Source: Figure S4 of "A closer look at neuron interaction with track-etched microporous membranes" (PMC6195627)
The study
The authors culture human neuron-like cells, mainly SH-SY5Y neuroblastoma cells differentiated with retinoic acid, on track-etched polycarbonate membranes 20–25 µm thick, pierced by straight channels. They compare pore diameters and seeding densities, using fluorescence and scanning electron microscopy, to study how cells and neurites interact with the pores.

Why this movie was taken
It is one of a group of supplementary items (S2–S6), including live recordings, that accompany the electron microscopy of fixed cells by following living cells near pores. It is a single grey-scale panel that looks like transmitted light, with no visible fluorescent marker. The caption gives only the figure number, so the cell line (probably SH-SY5Y), pore diameter, coating and any treatment of this recording are unsure. 293 frames; the frame interval and total duration are not given. A white scale bar is at lower right, its length not stated.

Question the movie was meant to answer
How do living cells on a porous membrane behave over time, in shape, position and direction, in relation to the pores?

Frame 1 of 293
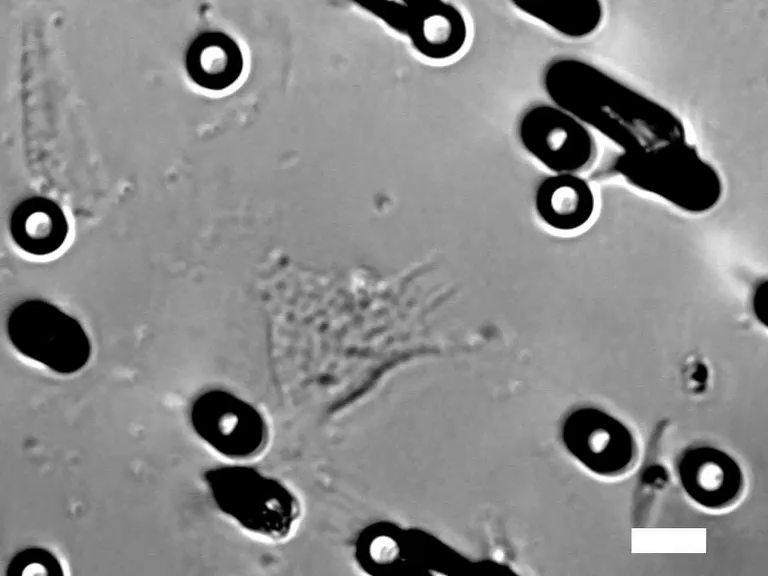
Neuron-like cells, probably SH-SY5Y, are living on a polycarbonate sheet pierced by straight channels, whose mouths appear as dark-rimmed discs and ovals, with neighbouring channels merging in places. On flat substrates, such cells anchor through integrin adhesions, pull on them with actomyosin, and advance by actin-driven protrusions, while microtubules support longer neurites. A pore removes adhesive surface and offers a curved rim and wall instead, so a protrusion could bridge it, skirt it or enter it. The recording asks which of these living cells do, although the pore mouths are so dark that anything inside them would be hard to see.

At the start, the central cell is well spread and lies on the flat membrane between pores. Its thin body is packed with granules, probably vesicles and other organelles, and no nucleus can be made out with confidence. Smooth, inward-curving edges run between its corners, as expected of a cell under tension between adhesion sites. One corner draws out into a tapered process away from the nearest pore, ending beside a small dark speck; short thin spikes project beside it, and the opposite end narrows toward an oval pore and the irregular opening below it. These could be advancing protrusions or retraction fibres; a single frame cannot give direction. A second, elongated granular body that reaches a pore rim is probably a cell. A slender dark streak between two other pores could be a cell or a channel running obliquely under the surface. Granular material in the irregular opening may be cellular, but this is unsure.

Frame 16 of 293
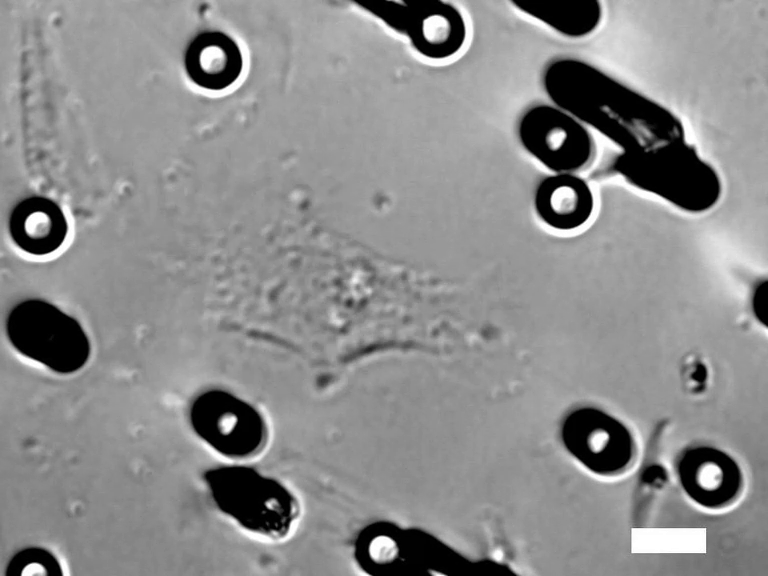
The central cell lets go of the membrane beside the oval pore and the irregular opening, and respreads over pore-free surface. Its narrow end fills the gap between the two until frame 7, with granular cytoplasm reaching the bright halo at the oval pore's rim from frames 4 to 7, so contact is likely. By frame 9 that end has pulled back, leaving two inward-curving edges that meet at a small dark body. This body lay under the cell at the start and does not move, so it is probably a particle fixed to the membrane where the edge catches, rather than part of the cell. The fast withdrawal suggests that adhesions by the pores failed under actomyosin tension. A faint thread trails toward the former position until about frame 14, then is lost, as expected of a retraction fibre, which favours reading this end as a rear.

Meanwhile, the once-straight side turns granular and advances outward, probably by actin-driven spreading, so the cell becomes broader and flatter. The thin spikes near the tapered process disappear early, either withdrawn or absorbed, while the process keeps pointing to the fixed speck at its tip, possibly an anchor. The withdrawal may be pore avoidance or ordinary shape change; one event cannot tell. The neighbouring cells barely change.

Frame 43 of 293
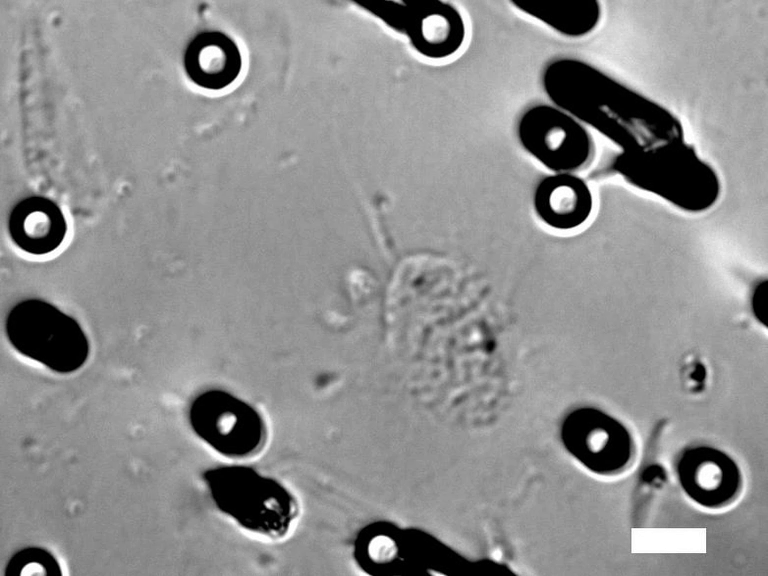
The central cell now migrates as a whole, releasing the side it had just spread and advancing over open membrane on the opposite side. By frame 18 its edge has slipped off the fixed dark body, and the notch becomes one nearly straight margin, as expected when a pinning point releases and cortical tension straightens the edge. From frames 25 to 34 the trailing side hollows and withdraws, leaving thin retraction fibres. The cell narrows to a triangle by frame 39, then its last corner pulls in by frame 43, leaving one long thread behind a compact, probably thicker body. The granular front has moved well beyond its former margin, consistent with actin-driven protrusion at the front and actomyosin contraction behind, and now covers the speck at the former process tip.

The brightest granule cluster stays in place as the cell slides off, so it was probably not an organelle; a smaller bright body beside it is uncovered by frame 30. Both, like the dark body, probably adhere to the membrane.

The cell has contacted no pore during this move, and its neighbours barely change, so this turn may reflect spontaneous polarity rather than pore guidance.

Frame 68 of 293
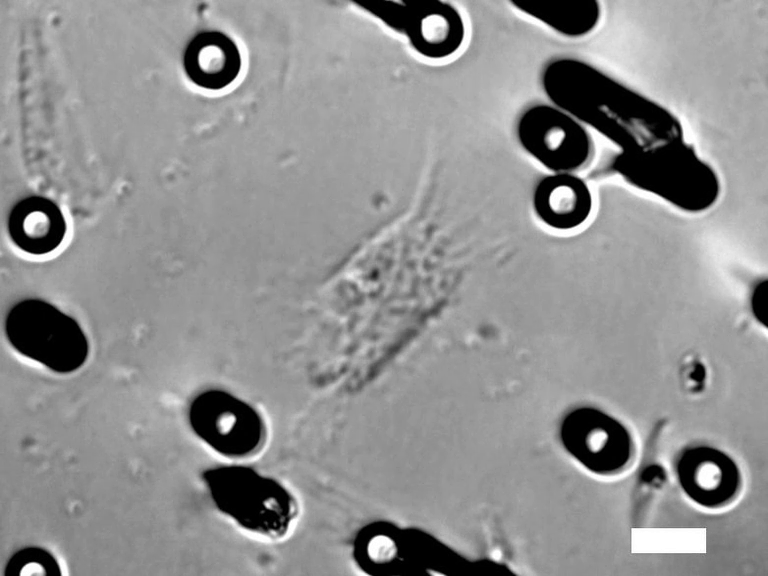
The central cell reverses its polarity: the side that was advancing becomes the rear, and the cell crawls back over membrane it had just left. The thread is gone by frame 47, probably reabsorbed or too thin to see, and by frame 51 a corner reaches back toward the stationary granule cluster. The former front then notches and, between frames 55 and 60, pulls in to a dense, nearly straight margin, either thickened by actomyosin contraction or folded. It uncovers the fixed speck at the former process tip, while the cell covers the granule cluster and reaches the dark body near the oval pore, so all of these are attached to the substrate and do not travel with the cell.

The cell is now stretched between two ends. By frame 64, fine extensions fan toward the paired pores on one side, and a thin thread reaches from the other end toward the oval pore. As the body shifts away from the paired pores, the fan is drawn into a few straight threads, one of them still long at frame 68, which fits retraction fibres better than probes. No pore entry is visible. Since this reversal begins on open membrane, it favours unstable polarity over pore repulsion. The neighbours barely change.

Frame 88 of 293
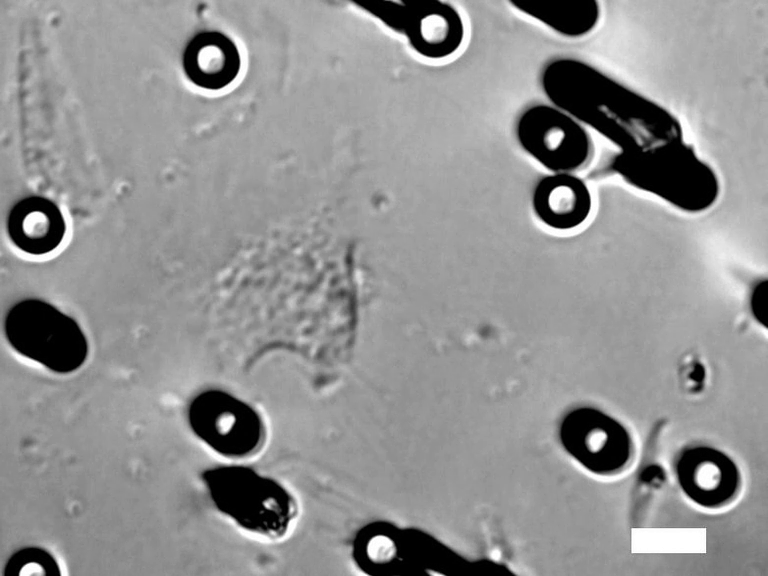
The central cell first completes its retreat from the paired pores, then spreads up to the oval pore and withdraws from it again. Its far end pulls in by frame 75, leaving straight threads that reach back toward its former position and are lost by frame 78, as expected of retraction fibres. The adjacent margin becomes dense and taut, probably under actomyosin tension, while the opposite end spreads toward the oval pore. Granular cytoplasm reaches the halo at its rim from about frames 78 to 82, so brief contact is likely, but no entry is visible.

That end then withdraws between frames 82 and 85, leaving short parallel threads over the ground it gives up. By frame 88 its edge is an inward arc pinned on one side at the fixed dark body, as expected when contractile cortex bows between remaining anchors. Meanwhile, granular cytoplasm advances on the side away from this pore, probably by actin-driven spreading.

This is a second withdrawal from the same pore's surroundings, compatible with avoidance, but the cell also reversed on open membrane, so unstable polarity could explain it. The neighbours barely change.

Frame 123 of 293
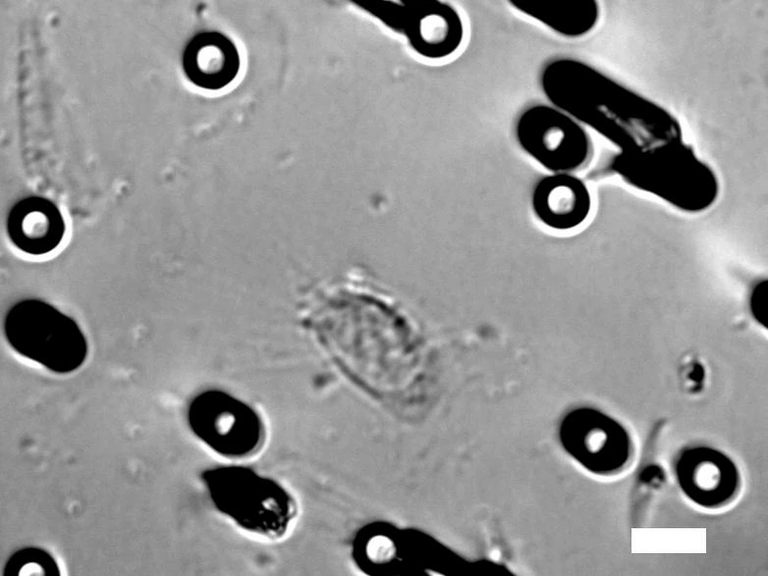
The central cell completes its withdrawal from the oval pore, then repolarises twice on open membrane and leaves along a new path. By frame 94 the notched side has pulled in to one dense, taut margin. The cell stretches between its ends by frame 100, and between frames 105 and 111 the corner away from the oval pore releases, leaving an obliquely cut edge. Meanwhile the dense margin shifts back toward that pore without reaching it, so a dense margin need not mark a contracting rear and may also be a thick or folded edge.

By frame 117 the cell is a narrow spindle with fine granular cytoplasm pushing out at one end, probably by actin-driven protrusion. Its opposite end then pulls in, leaving fibres over its old track, and by frame 123 the body is compact, probably thicker, behind a thin front. The bright granule cluster again stays put as the cell slides past.

No pore entry is visible, and these turns again favour unstable polarity, without excluding pore avoidance. The neighbours barely change.

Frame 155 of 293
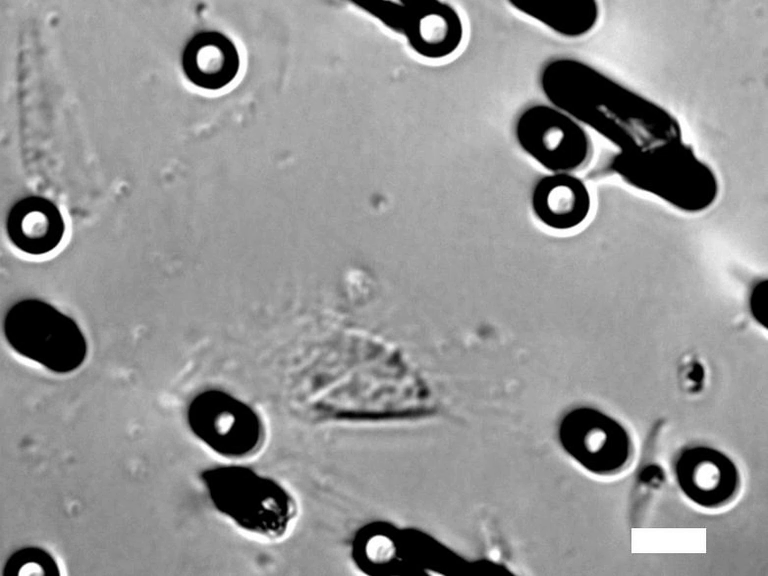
The central cell respreads on open membrane, contracts from one side, then moves sideways toward the oval pore beside the irregular opening. From the compact body at frame 123 it flattens within about ten frames into a broad sheet of fine granules, probably by actin-driven spreading into new adhesions. An inward-curving side at frame 134 suggests that the sheet is already under tension.

The cell then draws in the edge it had just advanced. By frame 144 that edge is a dense, straight margin, consistent with actomyosin contraction or a thickened fold, and it then nearly holds its place. The cell elongates along it, and by frame 155 its far end pulls in, leaving fine fibres, while thin granular cytoplasm spreads toward the pore over the fixed dark body. A bright oblique line across the body may be a fold or a tension fibre.

Faint streaks now lie beside this pore and may be thin protrusions, but no entry is visible. Moving back toward a pore weakens simple avoidance. The neighbours barely change.

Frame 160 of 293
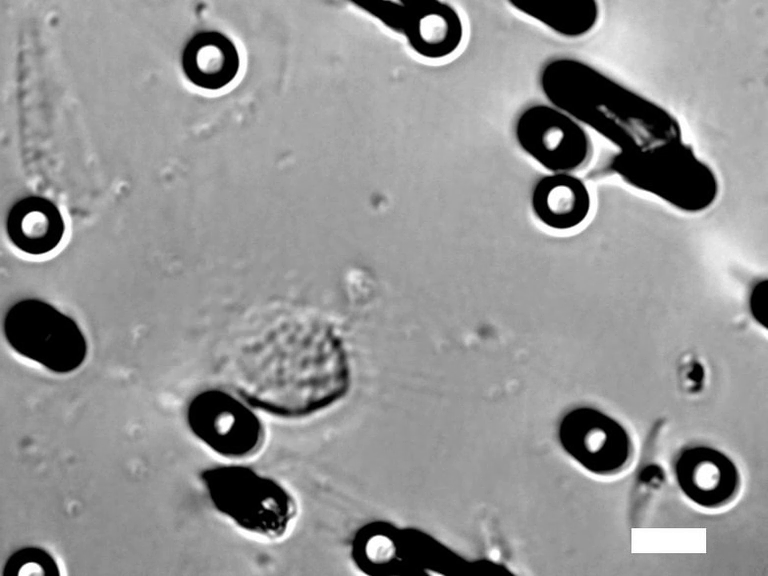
The central cell finishes its sideways move by hauling in its rear, and one end now presses against the rim of the oval pore, more closely than in its earlier brief visits. Granular cytoplasm advances on the pore-facing side, meeting the rim by frames 158 to 159, probably by actin-driven spreading. Meanwhile the opposite corner pulls in steadily, leaving straight fibres over its old track that are fading by frame 160, as expected when actomyosin contraction outpaces release of rear adhesions. As that corner is drawn in, the stretched triangle becomes a rounded, probably thicker body, and its straight dense margin bows outward and continues around the rear.

The bright oblique line is lost by frame 156, favouring a transient fold over a lasting tension fibre. The streaks beside the pore also fade, so they were not stable protrusions.

Reaching the rim further weakens simple avoidance. The dense margin runs into the pore's dark outline, but the halo and the black interior hide whether the cell adheres to the rim or enters. The neighbours barely change.

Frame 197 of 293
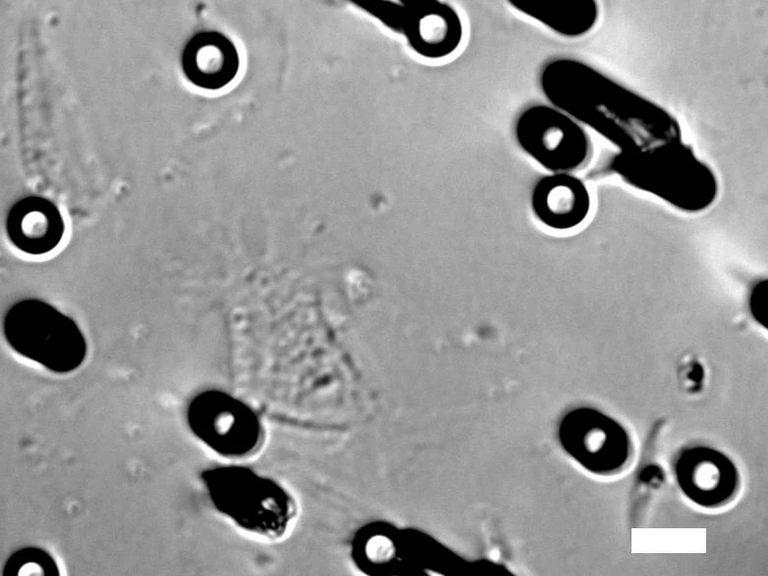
The central cell uses the oval pore's rim as a foothold, skirting the opening without visible entry, then reverses. By frame 166 the compact body has flattened again, and granular cytoplasm crosses the former dense margin beside the pore, so that margin was no lasting rear. Probably by actin-driven spreading, the cell advances along the pore's flank and reaches the irregular opening too, with cytoplasm against its rim from about frames 168 to 194, while its opposite end narrows to a tapered tip around frames 179 to 185.

That tip then broadens with fine projections, and the end beside the irregular opening withdraws between frames 185 and 197. The retreating edge becomes a straight line running from the oval pore's rim to an outer corner, where a thread trails at frame 191. A second straight edge also meets the rim, as expected if adhesions there resist actomyosin tension. This strengthens the case for rim attachment, although the halo hides the contact itself.

The cell does not visibly span either mouth, and the neighbours barely change. Another withdrawal follows contact with pores, but remaining at the oval rim for some 40 frames argues against simple avoidance.

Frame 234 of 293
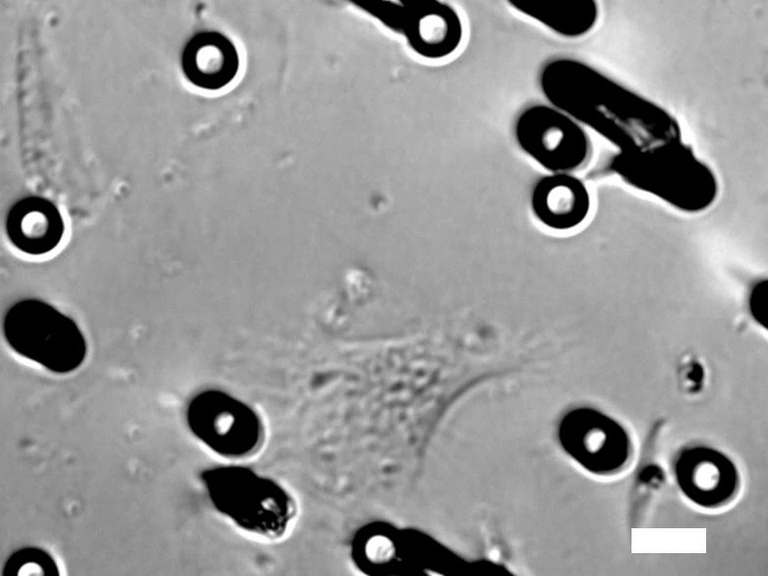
The central cell lets go of the oval pore's rim, moves off across open membrane, then respreads back toward the same pore. Between frames 197 and 199 both straight edges meeting the rim pull free, and a dense oblique margin faces the pore across a gap, probably because rim adhesions failed under actomyosin tension. The foothold was therefore temporary.

The cell then polarises away from the pore. Its flank brushes the rim again at frames 210 to 215 as it narrows, and by frame 215 it is a wedge with granular cytoplasm in front and trailing threads at its narrow rear, which pulls in by frame 222. It slides off the granule cluster and the smaller bright body beside it, both still in their old places.

From frames 222 to 234 granular cytoplasm crosses the dense margin toward the pore, and a fine fibre from beside the fixed dark body reaches its rim, while the opposite side bows inward into a deep arc, as expected of contractile cortex between adhesions. Fine fibres fan from the arc's upper corner, perhaps probes. Release followed by renewed approach favours unstable polarity over avoidance; no entry is visible, and the neighbours barely change.

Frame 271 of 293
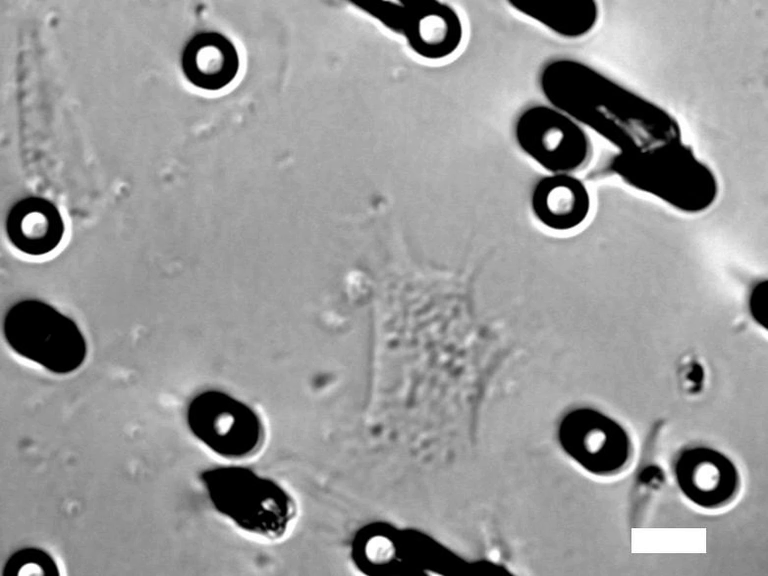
The central cell abandons its renewed approach to the oval pore, then respreads on open membrane toward the side it had been pulling in. Thin cytoplasm and fibres stay near that rim until about frame 249. Meanwhile the deep arc straightens into a dense margin by frame 246, consistent with actomyosin contraction or a thickened fold, and its upper corner is drawn into a short taut tether ending near the fixed speck at the cell's original process tip. Between frames 248 and 253 the pore-facing end withdraws quickly, leaving a smooth, rounded edge and exposing the fixed dark body, probably as adhesions there released.

The cell then lengthens, and by frame 265 granular cytoplasm crosses the former dense margin, probably by actin-driven spreading. Fine projections fan from both ends; by frame 271 the upper end has shortened, leaving threads in front of it, so those now look like retraction fibres.

Faint strands between the irregular opening and a neighbouring pore look the same before and after the cell lies over them, and have been there since the start. They are probably marks in the membrane or an old process, not fibres left by this visit.

Another retreat follows an approach to this pore, but repeated returns still favour unstable polarity. No entry is visible, and the neighbours barely change.

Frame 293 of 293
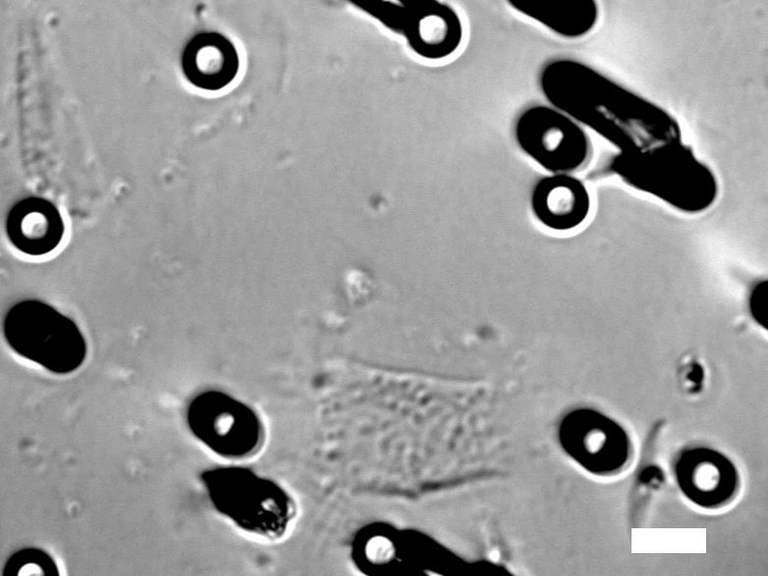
The central cell releases its upper end and migrates to the merged pores below, reaches their rim briefly and spreads sideways. One upper corner withdraws first, so by frame 275 the edge slants from the granule cluster to the fixed speck at the original process tip. By frame 282 the last corner has let go of the cluster and rounded up, while granular cytoplasm has advanced on the opposite side, consistent with rear contraction coupled to actin-driven protrusion. This supports reading the upper threads as retraction fibres.

By frame 286 the rear is one taut, straight margin. By frame 289 the leading edge has also become dense, probably contractile or folded. It meets the bright rim of the merged pores at about frames 289 to 291, then draws back by frame 293, leaving the cell stretched between two lateral ends. One end again reaches the fixed dark body near the oval pore, and faint fibres lie near the irregular opening, crossing the older strands.

Across the recording, this cell repeatedly repolarises and touches pore rims only temporarily, with no visible entry. That favours unstable polarity, though pores may still bias its turns. The neighbours barely change, so they offer no second example of this motility.

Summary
The central cell, probably SH-SY5Y, crawls by coupling protrusion, probably actin-driven, to rear contraction, probably actomyosin, with adhesions holding its corners until they release. It begins well spread with one end at the oval pore and irregular opening, withdraws by frame 9, then crosses open membrane and contracts by frame 43. It reverses by frame 68, reaches the oval pore's rim again at frames 78–82, retreats by frame 94, and repolarises through frame 123. After moving sideways (frame 155), it meets that rim at frames 158–159 and stays for about 40 frames, also reaching the irregular opening at frames 168–194. At frame 197 two straight edges converge on the oval rim, suggesting attachment, but by frame 199 they have pulled free. It brushes the rim at frames 210–215, reapproaches by frame 234, retreats by frame 253, and touches the merged pores at frames 289–291 before drawing back. Threads repeatedly trail from withdrawing ends, consistent with retraction fibres. Spreading and compact phases alternate, changing the covered area roughly twofold, while the neighbours barely change.

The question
The movie answers this partly. The one clearly motile cell keeps changing shape and direction, mostly on flat membrane, and treats pore rims as temporary footholds, the longest at frames 158–197. I saw no pore entry and no spanning of a mouth, but the pore interiors are too dark for entry to be excluded. Withdrawals near pores (frames 7–9, 82–94, 248–253, 292–293) suggest avoidance, but reversals on open membrane (frames 51–68, 94–123) and repeated returns to the same rim fit unstable polarity better. In breast cancer cells confined to adhesive stripes, a front that meets the end of the adhesive area stops, and a new one forms at the opposite side (PMC7153896), so pores could still bias turns. One cell, no pore-free control, unknown timing and bright halos at the rims prevent a firm conclusion.

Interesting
1. One cell roams while its neighbours stay put (frames 1–293). The elongated one keeps even its granule pattern, and the slender one may be a channel under the surface. In a companion recording (Figure S3) a rounded cell beside a pore changes shape visibly, so these neighbours may not be healthy living cells, and they say little about whether pores affect movement. SH-SY5Y cultures do contain neuron-like and flatter, substrate-adherent cells (PMC3776921), so phenotypic diversity is an alternative. The contrast is clear, its cause a guess. Motile cells also appear in the companion recordings (Figures S3, S5, S6), so this motility is not unique. Test: track many cells, then stain for neuronal and mesenchymal markers and viability.

2. Dense margins change role: granular cytoplasm later crosses one (frames 155–166), and the final leading edge becomes dense (frame 289). Actomyosin bundles might assemble and dissolve as polarity switches. The switching is fairly sure, the mechanism unsure, since folds look similar. Test: image live actin and myosin reporters, with myosin inhibition.

3. Small particles fixed to the membrane may act as anchors: an edge catches on one at frames 9–16, an arc ends on it at frame 88, and a taut tether ends near another at frames 238–248. None moves detectably, so the cell pulls against them or merely beside them. They could be sticky debris or remnants of earlier cells; confidence is moderate for the catching, low for adhesion. Test: traction imaging and paxillin staining around such particles.

